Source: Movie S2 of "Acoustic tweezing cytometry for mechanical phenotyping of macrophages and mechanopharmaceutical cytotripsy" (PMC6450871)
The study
The authors attach gas-filled lipid microbubbles to integrins on mouse macrophages, apply a force to the bubbles with ultrasound (US), and use the bubble's position over time as a creep test of cell mechanics. They compare untreated cells, cells given the drug clofazimine in soluble form, cells loaded with drug crystals or polyethylene beads, and fixed cells.

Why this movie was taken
It is the soluble clofazimine example of the mechanical test. Peritoneal macrophages from mice were incubated overnight with 5 µM soluble clofazimine, then washed. Single bright-field panel, no fluorescence; the blue arrow marked MB points to the microbubble, which is coated with RGD peptide to bind integrin. One US pulse is given (1.25 MHz, 50 ms, 0.025 MPa) from a transducer tilted 45° to the dish. The camera recorded at 2000 frames/s; the printed clock runs from -0.05 s to 1 s, with t = 0 the pulse start and a label giving the US state. The spacing of the 196 movie frames is not stated. Scale bar 10 µm.

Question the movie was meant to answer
How does the position of the attached microbubble behave before, during and after the ultrasound pulse in a macrophage treated with soluble clofazimine?

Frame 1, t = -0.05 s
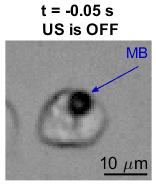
A mouse peritoneal macrophage, exposed overnight to soluble clofazimine, is resting with a gas microbubble as a mechanical handle on its surface. The bubble's RGD peptide binds integrins, transmembrane receptors that, in adherent cells generally, connect through adaptors such as talin to cortical actin. Force on the bubble should therefore pass through the integrins into the membrane and the actomyosin cortex beneath. The ultrasound pulse will push the bubble for 50 ms, too briefly for much cytoskeletal remodelling, so its displacement should mainly report passive mechanics: elastic stretch recoils, while viscous flow or slipping bonds leave a residual offset.

For now no acoustic force acts, and this position is the baseline for the creep test. The cell is about 16 µm across, rounded with one flattened side, and its outline is continuous, with no blebs to suggest gross damage. The bubble, 5-6 µm wide and dark because gas refracts light strongly, lies inside the outline near the margin opposite the flattened side. It probably sits on the upper surface, since in this technique the dish is usually inverted so that bubbles float up onto the cells (PMC10590420). One frame cannot show how firmly it is bound; its response to force will test that. The cell interior is mottled, with no obvious drug crystals, as expected for soluble drug, although bright field cannot reveal how much clofazimine the cell took up.

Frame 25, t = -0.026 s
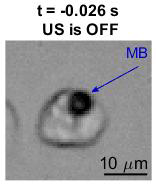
The macrophage and its bubble stay at mechanical rest: over these 24 ms the bubble holds its position to within about 0.02 µm and the cell margin does not change, so the unloaded baseline is steady. Any active pulling by the cortex on the bubble's integrins is too slow or too small to see here. That is expected, because actin turnover and myosin-driven transport generally take seconds or longer to move a bead or bubble appreciably. The faint brightness changes inside the bubble and in the cytoplasm come and go between frames and are no sign of remodelling.

The stillness also hints at attachment. A free bubble of this size in water would typically diffuse about 0.06 µm along each axis in this time, somewhat less near a cell surface, and this one wanders less than that, so the cell is probably restraining it. The record is still short, so loading remains the real test. The steady baseline means that an abrupt shift at pulse onset could be attributed to acoustic force rather than to drift or crawling.

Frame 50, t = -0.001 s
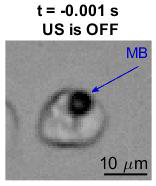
The macrophage and its bubble are still at mechanical rest 1 ms before the pulse. Neither the bubble's position, steady to about 0.02 µm, nor the cell margin has changed. The unloaded record now spans 49 ms, about as long as the coming pulse, so it serves as a matched control: over one pulse length, drift and cortical activity in this cell do not visibly move the bubble.

The longer rest strengthens the case for a tether. Free diffusion would by now have carried the bubble roughly 0.1 µm sideways, and buoyancy points the same way. A free gas bubble of this size should rise in water at roughly 10-15 µm/s, or about half a micrometre or more over this baseline, and would soon leave the cell. If the dish is upright with the bubble on the upper surface, its constant size and sharpness also make attachment likely, presumably through RGD-bound integrins. Rest cannot tell how stiff that link is, or whether clofazimine has altered it.

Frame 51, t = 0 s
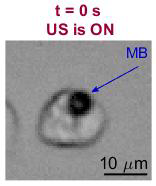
The macrophage is at the very start of its loading test and is already beginning to yield. In the frame marked as pulse onset, the bubble sits about 0.05-0.1 µm from its resting position, shifted away from the nearby margin. That is tiny, but several times its scatter at rest. The cell outline shows no clear change. The sound has probably acted for at most a fraction of a millisecond, so this is the foot of the creep curve and the shift should be read as its first instant.

A bubble this small has negligible inertia, so the integrin-linked membrane and cortex, together with fluid drag, should set how fast it moves. For a gas bubble 5-6 µm wide, 1.25 MHz is close to the expected resonance, so it probably pulsates and feels a strong radiation force along the beam. Those pulsations are far too fast for this camera, and its apparent diameter is unchanged. The tilted beam should push partly sideways, the component this view can reveal.

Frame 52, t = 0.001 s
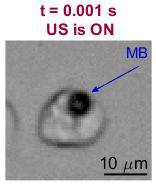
The macrophage yields quickly in this first millisecond of load. The bubble is now about 0.2 µm from rest, roughly 0.1 µm farther than at onset, so it is moving at 100 µm/s or more from the nearby margin toward the cell's middle. Its apparent size is unchanged.

Such a step is what a soft elastic link would give before viscous elements can flow. The membrane, glycocalyx and nearest actin filaments around the integrin patch probably stretch almost at once, although slack being taken up or the bubble starting to roll on its adhesions would look similar.

The bubble is nevertheless strongly held. A free bubble of this size in water, pushed sideways by only 100 pN, would drift about 2 µm per millisecond, ten times what is seen, and estimates for similar bubbles in this technique are in the nanonewton range (PMC10590420). Integrin bonds backed by a viscoelastic cortex are the likely restraint, though a weaker force or one pressing the bubble mainly into the cell is possible.

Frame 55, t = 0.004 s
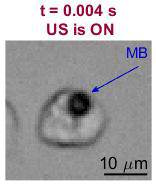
The macrophage is yielding more slowly after its fast first step. Over these 3 ms the bubble moves about another 0.08 µm toward the cell's middle, reaching nearly 0.3 µm from rest. Its speed has fallen from 100 µm/s or more to about 25 µm/s while the sound stays on. The cell is already deforming beyond the bubble's footprint: the margin beside the bubble, on the side toward which it is pushed, has moved outward by roughly 0.06-0.08 µm, while the flattened far side holds still.

This two-stage response fits a viscoelastic surface. The readily stretched membrane and nearest actin have probably taken up their slack, and further motion now needs crosslinked filaments to slide and cytosol to move through the mesh, which is slower. The displaced cytoplasm probably pushes out the neighbouring margin. The same slowing could come from a bubble that rolls a little and then is caught by its stretched adhesions, so the spring need not lie in the cortex alone.

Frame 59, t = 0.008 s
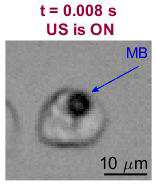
The macrophage keeps creeping under the steady load, and more slowly again. Over these 4 ms the bubble advances about 0.07 µm in the same direction, to roughly 0.35 µm from rest, a rate of 15-20 µm/s. The motion is well above the resting scatter. The margin on the side toward which the bubble is pushed stays displaced outward by just under 0.1 µm, while the flattened side does not move, so the cell is deforming on one side rather than sliding as a whole.

Underneath, the bubble is probably dragging its integrin patch and stretching the attached membrane and actin cortex, while crosslinked filaments and cytosol flowing through the mesh resist. A fast, then progressively slower yield is seen in stem cells tested the same way, where bound bubbles creep during a 50 ms pulse (PMC10590420). Integrin-ligand bonds often last seconds under load, so widespread rupture within 8 ms seems less likely than stretch, though slow slippage of the patch is not excluded.

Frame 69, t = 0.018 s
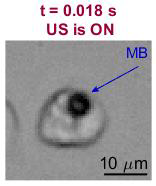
The macrophage continues to yield, but slowly: over these 10 ms the bubble moves only about 0.05 µm farther toward the cell's middle, reaching roughly 0.4 µm from rest. It took about half that distance in the first millisecond. The rate is now 5-6 µm/s, down from 15-20 µm/s, although the ultrasound has not changed. The bubble advances without a jump, and the margin beside it, on the side toward which it is pushed, remains about 0.1 µm outside its resting line.

Gradual slowing without a lurch fits a still-attached bubble straining a viscoelastic cortex, rather than integrin bonds failing together. As actin around the patch is stretched, it probably carries a growing share of the load, leaving less to drive filament sliding and cytosol flow. The bubble may also be rolling about its adhesive patch: its centre would then move farther than the integrins and cortex beneath, so this displacement need not equal cortical stretch.

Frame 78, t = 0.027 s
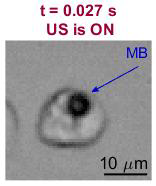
The macrophage is still giving way under the load. Over these 9 ms the bubble moves about another 0.1 µm in the same direction, to roughly 0.5 µm from rest, at about 10 µm/s. Creep has not stalled and is no slower than in the preceding 10 ms. The margin on the side toward which the bubble is pushed has moved out slightly farther, to 0.1 µm or a little more near the bubble, while the flattened side holds.

Continued flow after the fast first step suggests that the elastic elements do not yet balance the force. Crosslinks unbinding and rebinding in the cortex, membrane drawn toward the patch, and cytosol squeezed from under the bubble could all feed this slow advance; rolling or gradual slip of the adhesive patch could contribute.

The bubble's dark disc has narrowed slightly since onset, by roughly 0.2 µm, and its centre is brighter. It may be pressed deeper and out of focus, so sideways travel could understate the indentation.

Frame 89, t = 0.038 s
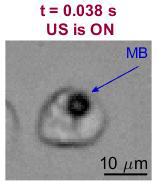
The macrophage continues to give, now gently: over these 11 ms the bubble advances about 0.06 µm toward the cell's middle, to roughly 0.55 µm from rest, an average of about 5 µm/s. The movement is small but clear against the resting scatter. The margin on the side toward which the bubble is pushed has bulged farther, about 0.15 µm outward and slightly more closest to the bubble, so the load is displacing part of the cell as well as the adhesive patch. The flattened side barely moves.

Most of the load is probably now carried by elastic tension in the actin cortex and membrane around the integrin patch, with slow residual flow as filaments slide and crosslinks rebind. The record cannot yet separate an approach to a plateau from the gradual, power-law creep seen in many cells. The bubble's slightly smaller, brighter-centred image has developed gradually with its movement, as an axial push would produce, although some loss of gas is not excluded.

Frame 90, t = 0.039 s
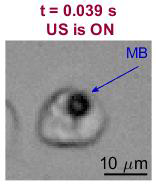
The macrophage does not measurably yield over this single millisecond of continued loading: the bubble stays about 0.55 µm from rest, where the pulse has pushed it, and the cell margin keeps its loaded shape. At the recent creep rate of about 5 µm/s, the bubble would move only about 0.005 µm in this time, below what the movie resolves, so the frame neither strengthens nor weakens the case for a plateau.

It does argue against an abrupt failure of the attachment in this interval. If the integrin bonds had given way together under a substantial sideways force, the bubble should have jumped visibly within a millisecond. Single bonds could still break and re-form unseen while the rest of the patch carries the load, probably passing it to the strained cortex. The bubble's image remains slightly smaller and brighter in the centre than at rest, a sustained change of load rather than flicker, consistent with its being pressed along the viewing axis.

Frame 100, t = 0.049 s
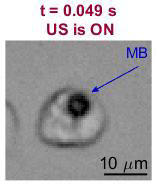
The macrophage has now nearly stopped yielding as the pulse reaches its last millisecond. Over these 10 ms the bubble moves only about 0.02-0.03 µm, and its creep has fallen to about 1-2 µm/s or less, no longer distinguishable from zero. It rests just under 0.6 µm from its starting place. The margin on the side toward which it is pushed stays bulged outward by about 0.15 µm.

Steady viscous flow or slippage at constant force would have kept the bubble moving at its earlier rate, so the integrin-linked cortex and membrane are probably close to elastic balance with the acoustic push. The slow-down over the whole pulse fits a fast elastic step plus a delayed stretch developing over some tens of milliseconds, but a weak power-law creep fits about as well. Rolling into new RGD-integrin contacts could also bring the bubble to rest. One treated cell cannot show whether clofazimine altered this response.

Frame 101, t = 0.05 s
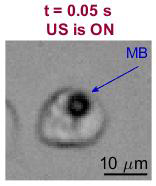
The macrophage ends its loading phase still holding the bubble at its displaced position, just under 0.6 µm from rest. Over this last millisecond the bubble does not measurably shift and the neighbouring margin keeps its outward bulge. The bubble's image is still slightly smaller and brighter in the centre than at rest, as it has been for most of the pulse. The attachment has not visibly failed by the end of the pulse.

This is the reference point for recovery. If about a nanonewton acted sideways, the apparent stiffness is near 2 nN/µm, and against water drag alone such a spring would return the bubble within about 0.1 ms. A return over many milliseconds would therefore reflect dissipation in the cell itself, probably from crosslinked actin and cytosol moving through the cortical mesh. The true force is unknown, and estimates for similar bubbles at slightly higher pressure reach about 20 nN (PMC10590420), so the stiffness could be ten times greater.

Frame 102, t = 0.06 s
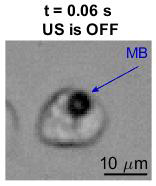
The macrophage is recoiling now that the load is gone: within 10 ms of the pulse ending, the bubble moves about 0.3 µm back toward the nearby margin, retracing its path under ultrasound. More than half of the nearly 0.6 µm displacement is recovered, so much of the push was stored elastically. That supports a viscoelastic solid and argues against displacement by flow or bond slippage alone. The cell recoils with it: the bulge in the margin beside the bubble falls to about half, and the bubble's image regains most of its resting size and dark centre.

With the acoustic force off, strained crosslinked actin and membrane are probably pulling back through the integrin patch, which evidently still holds the bubble, and the displaced cytoplasm flows back. A bubble that had rolled against stretched adhesions could also spring back, so the cortex may not be the only spring. The remaining 0.25 µm may be delayed recovery, slowed by dissipation in the cortical mesh, or permanent rearrangement.

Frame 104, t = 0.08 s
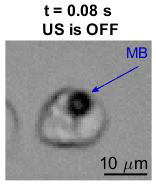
The macrophage is still recoiling, but much more slowly than just after the pulse. Over these 20 ms the bubble returns about another 0.08 µm toward the nearby margin, at roughly 4 µm/s, compared with about 30 µm/s in the first 10 ms. Some 0.15 µm of the displacement remains, and the margin beside the bubble is still slightly bulged. The bubble is seated at its site, so the attachment has survived loading and release.

A fast return with a slow tail is what many cells show after brief loading, and stem cells tested with bound microbubbles recover in a time-dependent way too (PMC10590420). Stretched membrane and actin probably shorten quickly, then slower rearrangements, such as crosslinks rebinding and cytosol flowing back through the mesh, limit the rest. The marked change in rate makes one elastic element with one damper a poor description. Whether the remaining offset is delayed elasticity or lasting rearrangement of the cortex or adhesive patch is still open.

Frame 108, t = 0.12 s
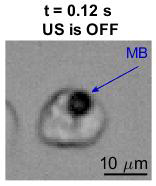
The macrophage is still recovering, through a slow tail. Over these 40 ms the bubble drifts about another 0.07-0.08 µm toward the nearby margin, at about 2 µm/s, half the rate of the previous 20 ms. It now lies less than 0.1 µm from where it started, so more than four fifths of the displacement has been recovered. The margin beside it is still relaxing inward, with only a few hundredths of a micrometre of bulge left.

Most of the elastic energy stored around the integrin patch has probably been spent. What remains is likely to be returning as strained crosslinks unbind and rebind and cytosol resettles, because the bubble is still moving the right way; a small lasting slip in the cortex or adhesive patch cannot yet be excluded. Recovery has now been watched for 70 ms, longer than the load itself, so unloading in this cell has both a fast part and a part slower than the pulse.

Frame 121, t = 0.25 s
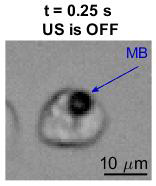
The macrophage completes its recoil in this interval. Over these 130 ms the bubble covers its last 0.05-0.07 µm toward the nearby margin, at about 0.5 µm/s, and reaches its resting position to within about 0.02-0.03 µm. Most of the cell margin, the bubble's size and its centre are back to their resting state as well.

The full return means that little of the push became lasting slip. The slowest part was probably delayed elasticity, in which strained crosslinks unbind and rebind and the cortical mesh refills with cytosol, rather than plastic rearrangement of the cortex or adhesive patch. A bubble that had rolled on its adhesions must have rolled back.

The attachment looks sound 200 ms after the load: by buoyancy a freed bubble should have risen 2-3 µm, yet this one keeps its sharpness and returns to its own site, if it sits on the upper surface. RGD-bound integrins are the likely tether.

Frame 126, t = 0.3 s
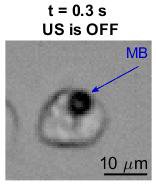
The macrophage is back at mechanical rest: over these 50 ms the bubble stays within about 0.02 µm of its position before the pulse, its size and sharpness are steady, and the cell outline holds. The cell has now been unloaded for 250 ms, five times the length of the pulse.

The stretched membrane and actin cortex have probably released nearly all their elastic tension, leaving too little pull to move the integrin patch visibly. Any lasting slip along the direction of push must be smaller than a few hundredths of a micrometre, about one twentieth of the displacement, so the loading was almost fully reversible. Active responses to integrin loading, such as Rho-driven myosin contraction, usually take seconds to minutes in other cells, so the stillness does not show whether this cell sensed the force.

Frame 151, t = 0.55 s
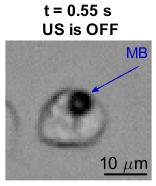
The macrophage stays at mechanical rest, with recovery finished. Over these 250 ms the bubble's position changes by only about 0.03 µm, and its apparent size and sharpness and the cell outline hold. If anything it has edged slightly past its starting place toward the nearby margin. That is too small to interpret firmly: it could be slow settling of the cell surface or faint drift of the sample.

The cell has now been unloaded for 500 ms, ten pulse lengths, so most of the elastic tension in the membrane and actin cortex has probably gone, with no offset left in the direction of push. A freed bubble should have risen 5 µm or more since release, so its unchanged focus further supports a surviving tether, presumably RGD-bound integrins. No bleb or swelling suggests membrane injury by the pulse, although such reactions often take seconds or longer.

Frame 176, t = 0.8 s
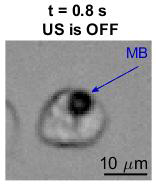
The macrophage remains at mechanical rest, now 750 ms after release. Over these 250 ms the bubble shifts by no more than about 0.02 µm, while its size and sharpness and the cell outline hold. It lies about 0.05 µm beyond its starting place, on the side opposite the push, so no lasting offset in the push direction remains and a hidden slow tail of recovery in the cortex is unlikely.

The longer record adds a test of the tether that does not depend on buoyancy. A free bubble this size in water would typically diffuse sideways about 0.4 µm in the half second since 0.3 s, somewhat less close to a cell surface, yet this one has moved about a tenth of that. The cell is therefore probably restraining it sideways, presumably through RGD-bound integrins that outlasted the pulse. Myosin has not clearly pulled the integrin patch along, though such transport often needs seconds to show.

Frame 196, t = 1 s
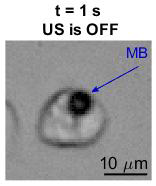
The macrophage ends the record at mechanical rest, with the bubble still held at its site. Over these last 200 ms the bubble stays within about 0.02 µm of one position, its size and sharpness and the cell outline hold, and the small brightness changes in its centre do not persist. No late creep, detachment or blebbing appears in the 950 ms after release.

Taken together, the bubble was steady before the pulse, stepped about 0.2 µm in the first millisecond of ultrasound, crept on to nearly 0.6 µm and almost stopped in the last 10 ms. It then recovered more than half of that within 10 ms of release and essentially all of it by about 0.2 s later. The margin beside it bulged and relaxed in step. That fits a reversible viscoelastic response, probably in the integrin-linked membrane and actin cortex, though rolling on stretched adhesions could contribute. Any effect of soluble clofazimine on this stiffness or recovery can be judged only against untreated cells under the same pulse.

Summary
This macrophage, treated with soluble clofazimine, carries a gas microbubble on its surface, presumably tethered through RGD-bound integrins to the membrane and actin cortex. Ultrasound pushes the bubble, so its position reports how that linked structure stretches, flows and recoils.

From -0.05 to 0 s the bubble is at rest to within about 0.02 µm. At pulse onset it steps about 0.2 µm within 0.001 s from the nearby margin toward the cell's middle, then creeps more slowly: about 0.35 µm from rest at 0.008 s, 0.4 µm at 0.018 s, 0.5 µm at 0.027 s and just under 0.6 µm at 0.05 s, almost stopping in the last 10 ms. The cell margin beside it bulges outward by 0.1-0.2 µm, while the flattened side holds.

When the force stops, the bubble returns more than half the distance by 0.06 s, is within 0.1 µm of its start by 0.12 s, and is back at rest by about 0.25 s. The bulge relaxes with it. This fits a reversible viscoelastic attachment with a fast and a slow part.

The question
The bubble is steady before the pulse, moves abruptly and then creeps to nearly 0.6 µm during it, then recoils quickly and returns fully through a slow tail. The movie answers the question clearly for this cell. Comparing -0.001 s with 0.001 s shows the fast step, 0.001 s with 0.049 s the creep, and 0.05 s with 0.06 s and 0.25 s the recovery.

The final displacement is uncertain by about 0.1 µm, because the bubble's image also changes slightly under load. No offset in the direction of push remains. Motion along the viewing axis is not measured, and one treated cell cannot show a clofazimine effect. In the paper's single untreated example the bubble travels about 1 µm and keeps about 0.2 µm of offset at 1 s, but bubble size, force and attachment differ between cells.

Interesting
1. The deformation reaches beyond the bubble. The margin on the side toward which it is pushed bulges by 0.1-0.2 µm, most near the bubble, and relaxes after release. I am fairly sure of the movement and unsure whether displaced cytoplasm, cortical tension or slight tilting of the cell carries it. Labelled actin and membrane imaged under load would separate these.

2. The creep has an immediate step and a slower stretch over tens of milliseconds. A spring-and-damper curve with a time of about 30 ms and a weak power law with exponent near 0.3 fit about equally well. Longer pulses, many cells, and actin or myosin inhibitors would test for a true plateau and identify the spring.

3. Under load the bubble's dark disc gradually narrows by about 5% and its centre brightens, and both return close to rest within 10 ms of release. The change clearly follows the load. The likely cause is pressing into the cell, which shifts focus, so sideways travel would understate the indentation, but this is a guess. Side-view or calibrated defocus imaging would test it.

